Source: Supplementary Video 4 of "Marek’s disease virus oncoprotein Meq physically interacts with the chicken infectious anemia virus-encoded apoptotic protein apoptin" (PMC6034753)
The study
The authors express Meq, apoptin or both in DF-1 cells, an immortalized chicken embryo fibroblast line, and test whether the two proteins interact and how this bears on apoptosis.

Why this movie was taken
It is one of the controls for the live apoptosis assay, filmed alongside cells given apoptin, Meq or both plasmids. The exact content of the transfection control is not described. Cells were seeded at 5000 per well in a 96-well plate; after overnight incubation a caspase 3/7 reagent was added, and green objects were counted as apoptotic cells. Phase contrast (grey) is overlaid with green fluorescence. Single panel, IncuCyte ZOOM, 10× objective, one image every 2 h; printed clock from day 0, 0:00 to day 3, 20:00 (92 h). Field 1.70 × 1.27 mm; scale bar 300 µm.

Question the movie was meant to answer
How much caspase 3/7 signal appears in control cells over the recording, when and where, and how do cell number and shape change?

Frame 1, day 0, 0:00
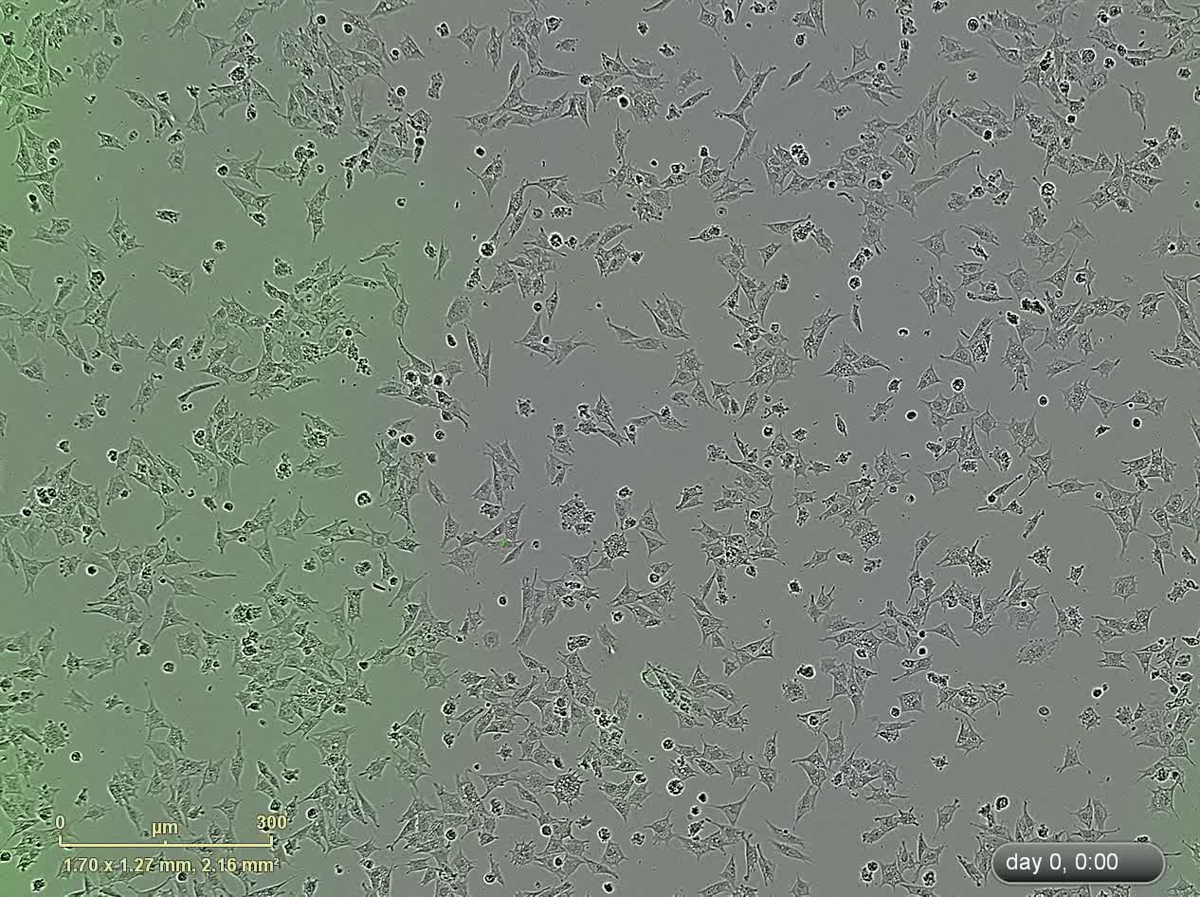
DF-1 cells are immortalized chicken embryo fibroblasts that crawl on the plastic with actin-driven protrusions, gripping it through integrin adhesions, and divide until crowding slows them. Their death program is held in check: caspases 3 and 7 exist as inactive precursors until initiator caspases cut them. Reporters of this type carry a DEVD peptide that active caspase 3/7 cleaves, freeing a dye that lights up on binding DNA (PMC6767243), so a dying cell should appear as a compact bright nucleus. As a control, this culture should show how much death arises without apoptin or Meq, though whether it received transfection reagent or empty plasmid is not stated. The captions of the sister movies count this clock as hours after transfection.

At the start, most cells are alive by shape and well attached: flat, angular or spindle-like, with pointed processes, gathered in loose islands with roughly a quarter of the surface free. Scattered among them are round, refractile cells and some granular, knobbly ones; these could be dividing, poorly attached, or stressed and dying, perhaps from handling, and one frame cannot separate these. No cell has a convincing caspase-positive nucleus; there is only a faint speck. That darkness is not yet evidence of health, because the reagent may not be in the well before the overnight incubation ends. The broad glow along one side covers empty plastic as well as cells, so it is background rather than caspase activity.

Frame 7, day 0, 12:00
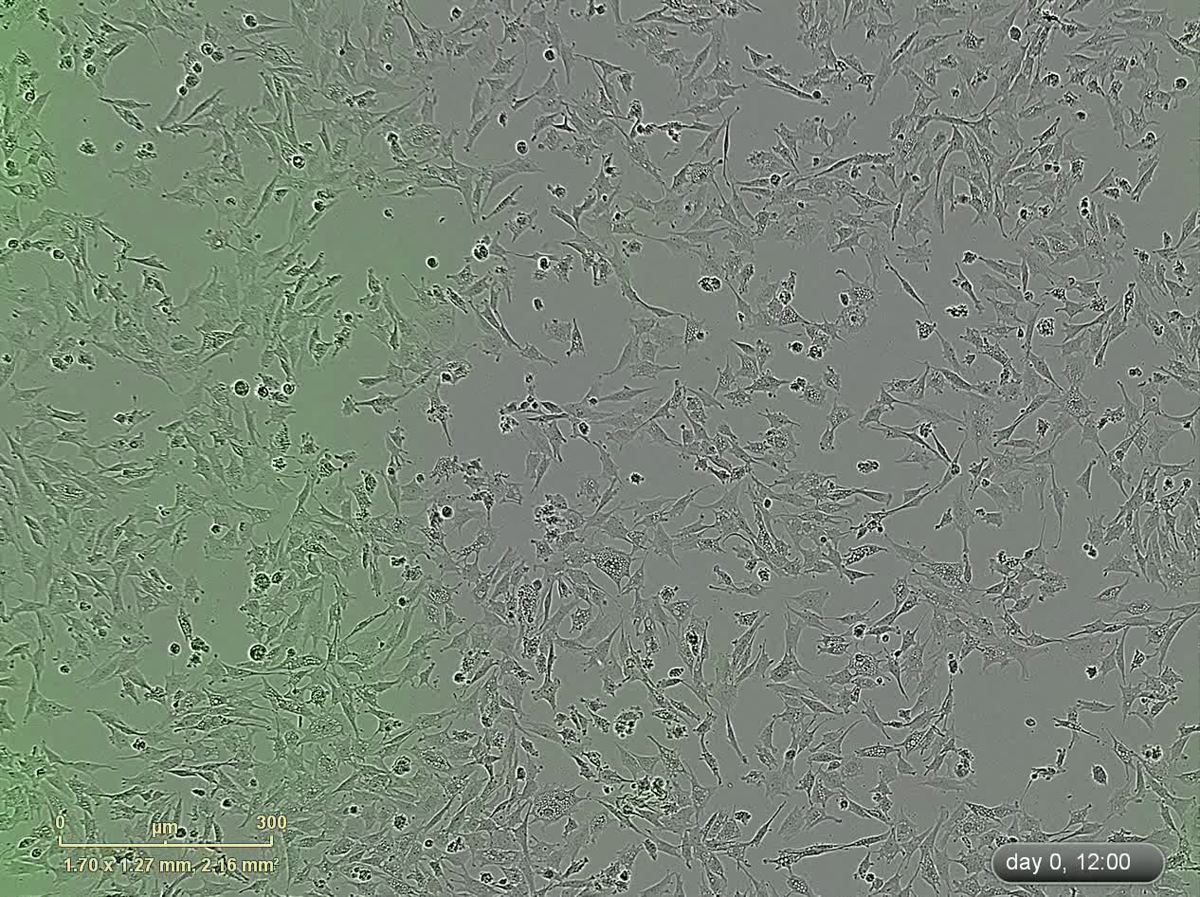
The fibroblasts are spreading, crawling and probably multiplying, as healthy attached cells with free space would. Over 12 h the compact, angular cells gradually flatten and lengthen into spindles, with many extending long processes, and the free surface falls from roughly a quarter of the field to about a seventh. Their loose islands join into a network, and neighbouring cells begin to lie parallel, most clearly in the denser lower part of the field. Actin-driven protrusion and new integrin adhesions probably power this. DF-1 cells in other work double 1.0 to 1.2 times per day (PMC3258366), so division should contribute, but larger spread areas and migration also fill the gaps, and coverage alone does not measure it.

Round cells remain scattered. Some may be dividing, but one large, granular cell in the lower-left region appears to stay rounded throughout, too long for ordinary mitosis. Other attached cells look filled with vesicles, perhaps from stress or uptake of transfection material. No nucleus is convincingly caspase-positive; the faint tint in the lower middle lies on a tangle of fibre-like material, so it is probably debris. If the reporter is still to be added, this says little about how many cells are dying.

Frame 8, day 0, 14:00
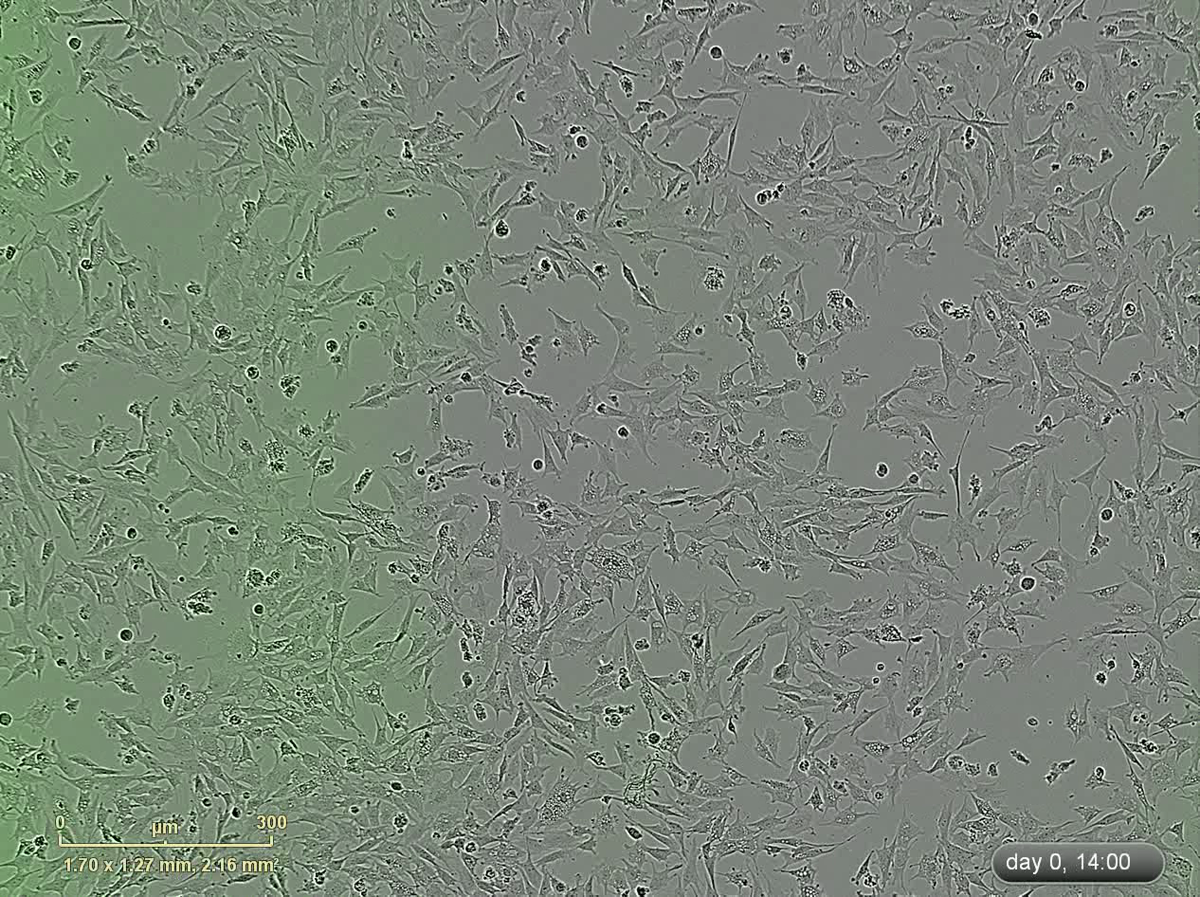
The fibroblasts keep crawling, reshaping and spreading into free plastic. Within 2 h the cell-free surface shrinks again, from about a seventh of the field to about a ninth, continuing the pace of the earlier hours. In the lower-left region, spindles have moved or turned and narrowed some gaps while others stay open. This fits cycles of protrusion, adhesion and rear release. Any gain in cell number is too small to separate from movement.

The rounded population also turns over. One large round cell there is gone from its place, and flatter cells now occupy the area. It may have finished mitosis and respread, moved, or detached; 2 h sampling cannot tell. Another nearby now looks knobbly, which could be blebbing, contraction or early respreading.

No nucleus carries a clear caspase 3/7 signal. The faint tint in the lower middle still follows a curly, fibre-like tangle and is probably autofluorescent debris. The vesicle-filled cells beside it are still attached, so their granularity probably reflects stress or uptake, but without knowing that the reporter is present their darkness cannot exclude caspase activity.

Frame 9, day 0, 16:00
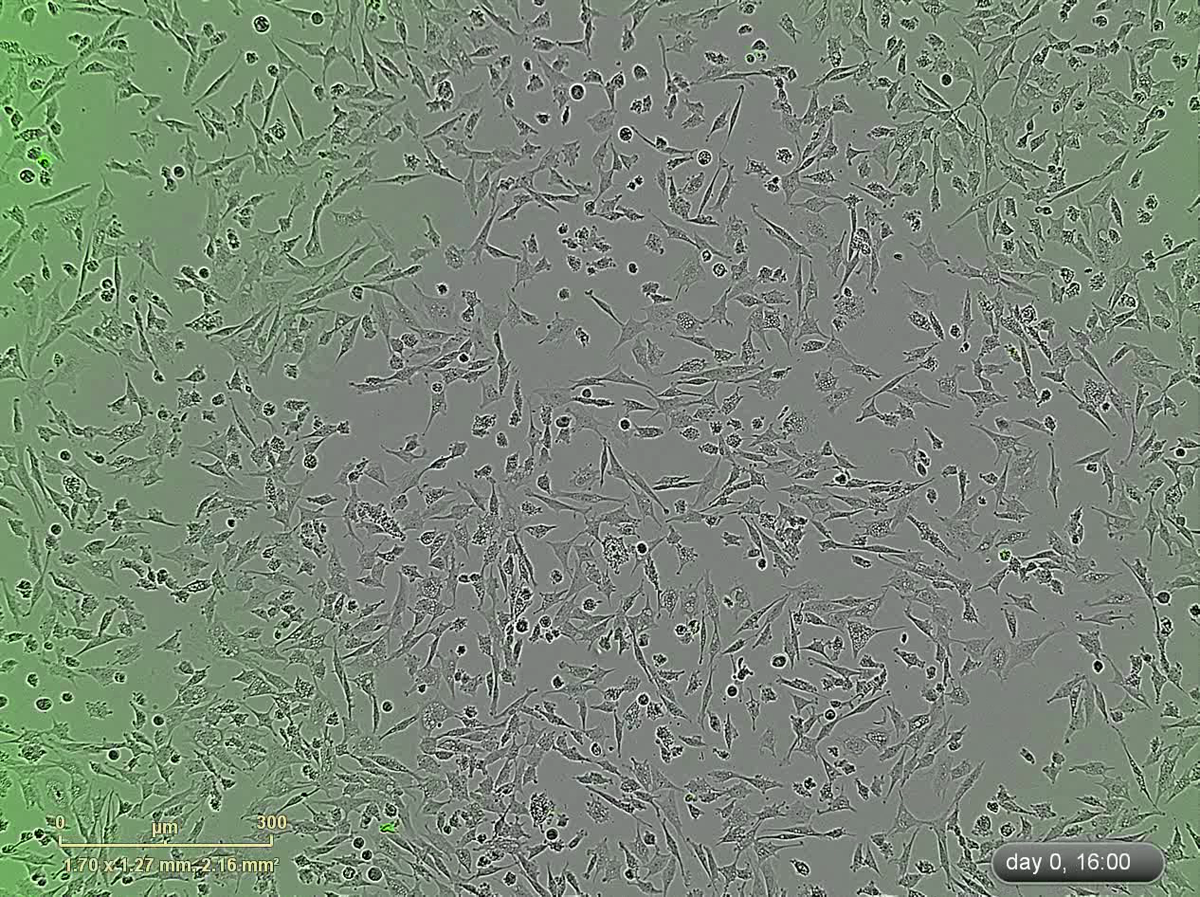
The fibroblasts abruptly pull in: across the field, flat, overlapping spindles become shorter, jagged cells with thinner processes, the network breaks into smaller groups, and small round cells multiply. Because so many cells change together within 2 h, a shared disturbance is likelier than ordinary crawling or a wave of mitosis. Actomyosin contraction and loss of adhesions are the probable mechanism. In the same interval the even glow over cells and empty plastic jumps, to roughly twice its level along the sides, as it would if the fluorogenic reagent had just been added. The study's other wells contract at the same clock time, including the negative control, which never shows reporter signal, so the trigger is probably the handling itself, such as cooling or fluid exchange, rather than the dye. Retraction alone can open these gaps, so they do not prove cell loss.

Caspase 3/7 signal now marks two clear spots and a few fainter ones, against none before. If the reporter was added only now, these could be early apoptosis or older deaths newly stained, and the earlier dark frames cannot report caspase activity. Most contracted cells remain negative, so shape change far exceeds detectable executioner activity.

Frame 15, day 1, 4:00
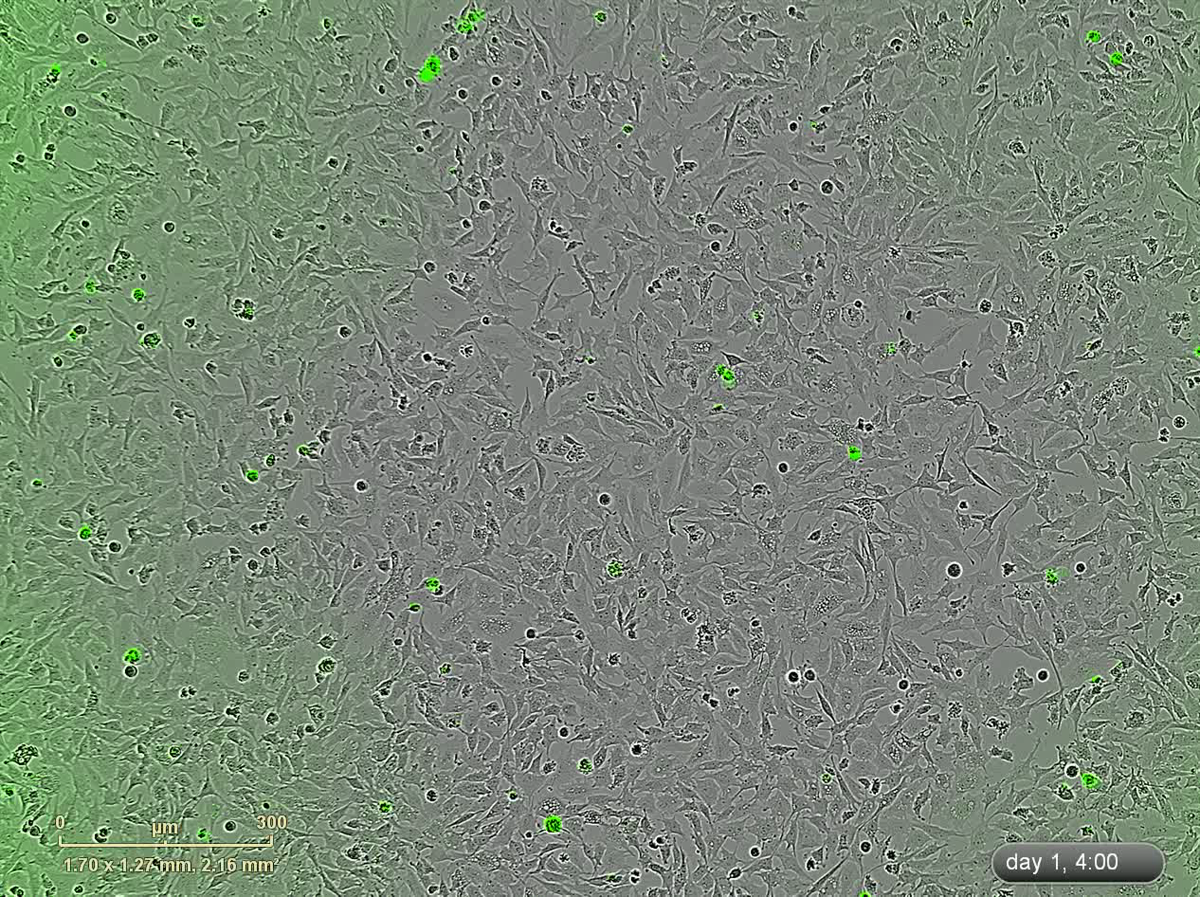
The fibroblasts recover from their shared contraction and fill almost all the free surface, while apoptosis rises in scattered individuals. Within 2 h many cells are already flatter and broader, so the retraction was reversible, not the start of mass death. Renewed adhesion and actin-driven spreading probably explain this fast phase. Over the next 10 h the gaps close into a nearly continuous sheet, probably with help from division: some caspase-negative round cells sit in close pairs, as new daughters might.

Caspase-positive spots climb from about 2 at 16:00 to 10 at 18:00 and about 35 now, mostly on rounded or knobbly cells. Reagent staining of cells already dead would appear soon after addition, so this slow climb over 12 h mainly reflects new deaths. In mid-field one cell turns positive at 22:00, the spot is double by 2:00, and one or two other cells within a few cell widths light up separately, while most neighbours stay dark; death appears to be cell by cell. Many vesicle-filled cells remain attached and negative.

The raised background glow persists, which fits reporter left in the medium. Low-level transfection toxicity, the handling stress and ordinary turnover could all contribute to these deaths.

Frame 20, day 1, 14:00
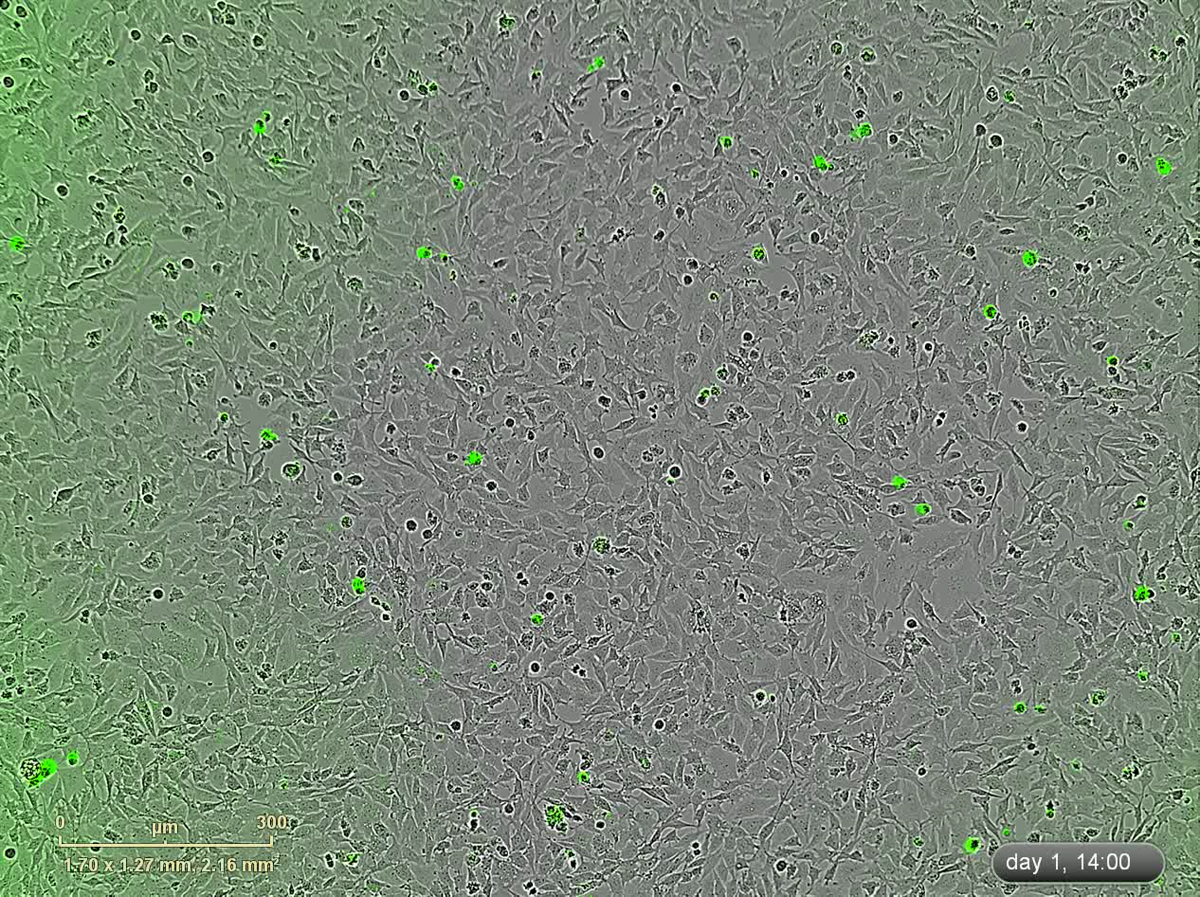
Apoptosis keeps rising, but more slowly, as individual fibroblasts switch on caspase 3/7 and later lose the signal while the living sheet packs in around them. Caspase-positive spots go from about 35 to about 50 over 10 h, so appearance still outpaces loss. In the lower-right region, a loose group of rounded cells becomes positive over about 6 h, peaks near 10:00, then fades or disperses without spreading through its neighbours. Dying cells probably detach, fragment or lose their dye, so each frame's count underestimates cumulative death. A granular mid-field cell or cluster is bright from 6:00 to 12:00 and almost dark by 14:00, as degrading or dispersing DNA would explain; another in the lower middle still carries signal.

The surrounding fibroblasts close most remaining gaps and look shorter and more tightly packed. Division probably outpaces loss, since spreading alone would not crowd them, although single cells cannot be followed reliably at 2 h. Round, caspase-negative cells persist, some paired like new daughters. Vesicle-filled cells also remain common and mostly negative, so granularity is still a poor predictor of apoptosis.

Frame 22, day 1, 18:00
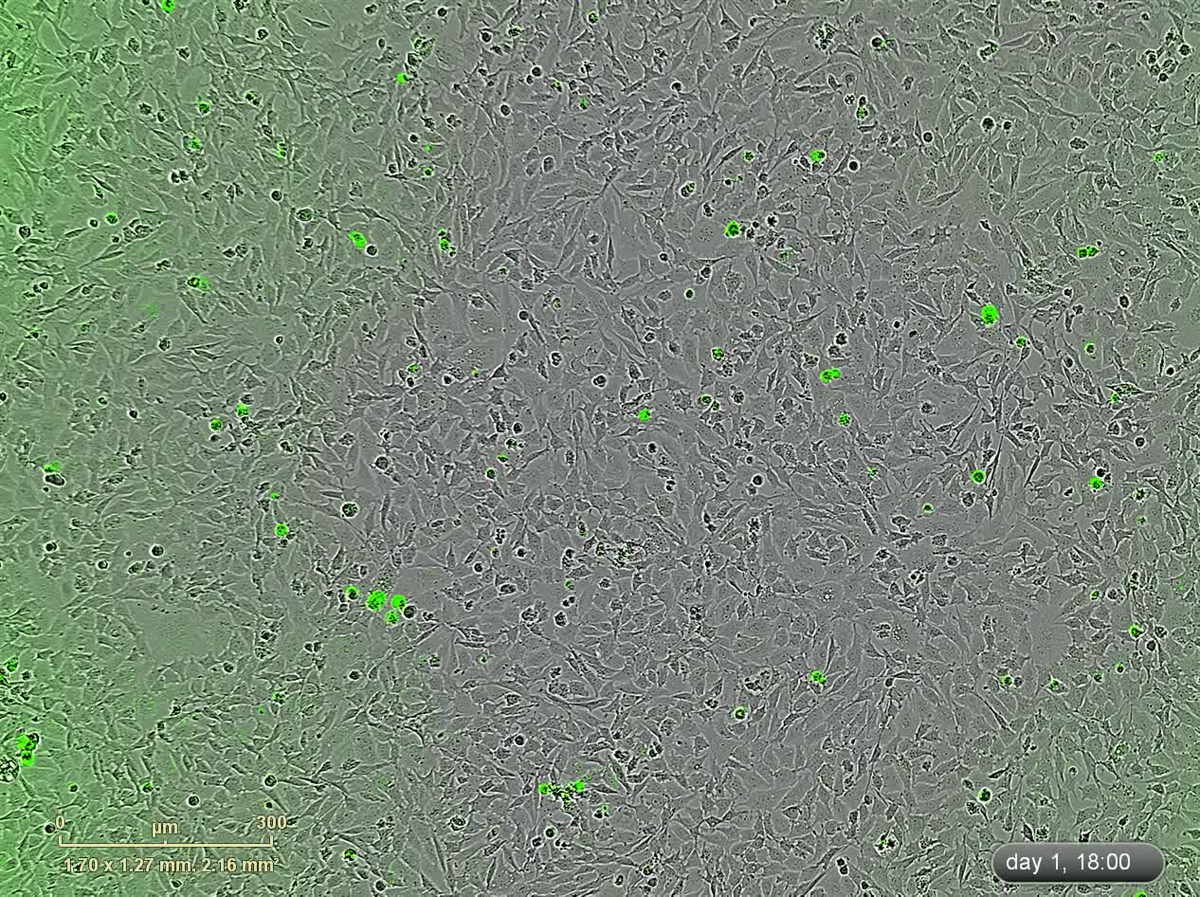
Apoptosis is still rising slowly in a sheet that is repairing itself. Caspase-positive spots go from about 50 to about 65 in 4 h, and the members change within hours: several bright cells from 14:00 are gone or faint while new rounded ones switch on elsewhere. In the lower-left region, one positive cell is followed by about three at 16:00 and four close together at 18:00. Related or equally stressed cells may be dying together, or loosened dying cells may be gathering; spread from cell to cell is possible but unproven, and most surrounding fibroblasts stay negative.

The mid-field cluster has now lost its signal completely, leaving dark granular debris. The lower-middle cluster still carries signal, but now brightest at its two ends, so fresh positives are joining the old remains.

Nearby, fibroblasts largely close a gap beside a caspase-positive cell within 4 h, probably by crawling and spreading, since division alone would be slow for this.

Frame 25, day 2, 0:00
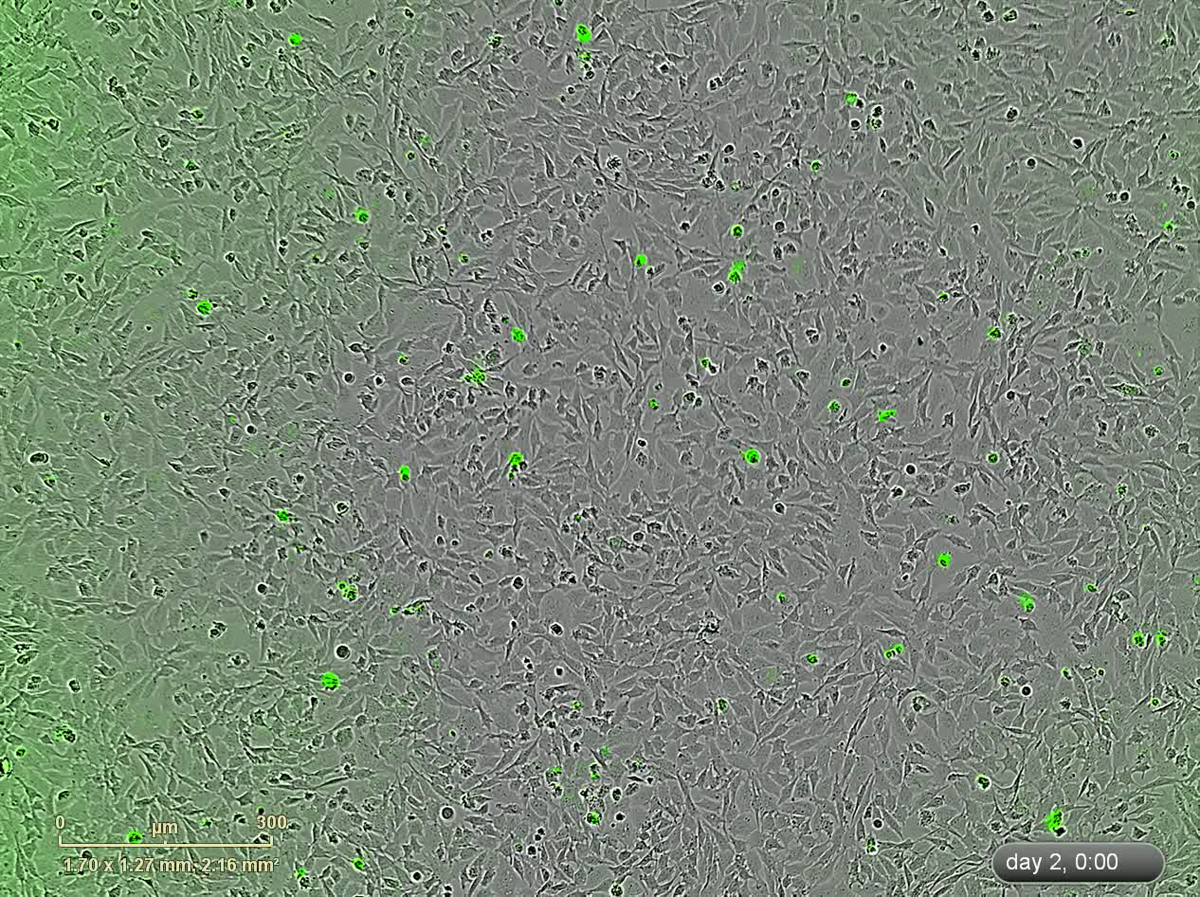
Apoptosis reaches a plateau of about 60 caspase-positive spots, with the most bright signal so far at 22:00, while individual dying cells come and go around a nearly continuous sheet. A group of small rounded cells left of mid-field has only faint signal at 20:00, becomes a bright clump by 22:00 and is a smaller, ragged remnant by 0:00. Caspase activation in several cells within one sampling interval is likely, though already-positive cells could also have gathered there. Other positive cells, including a pair in the lower-right region, last from 22:00 to 0:00.

The lower-left cluster shrinks to fainter, granular pieces over 6 h, with no advancing front of positive neighbours, which weakens the idea of cell-to-cell spread. The lower-middle cluster also breaks into several pieces, some still bright. Dying cells probably fragment and detach; neighbouring fibroblasts may also engulf debris, but this is not visible.

The living sheet shows little net change, so loss is probably being balanced by division and crawling into gaps.

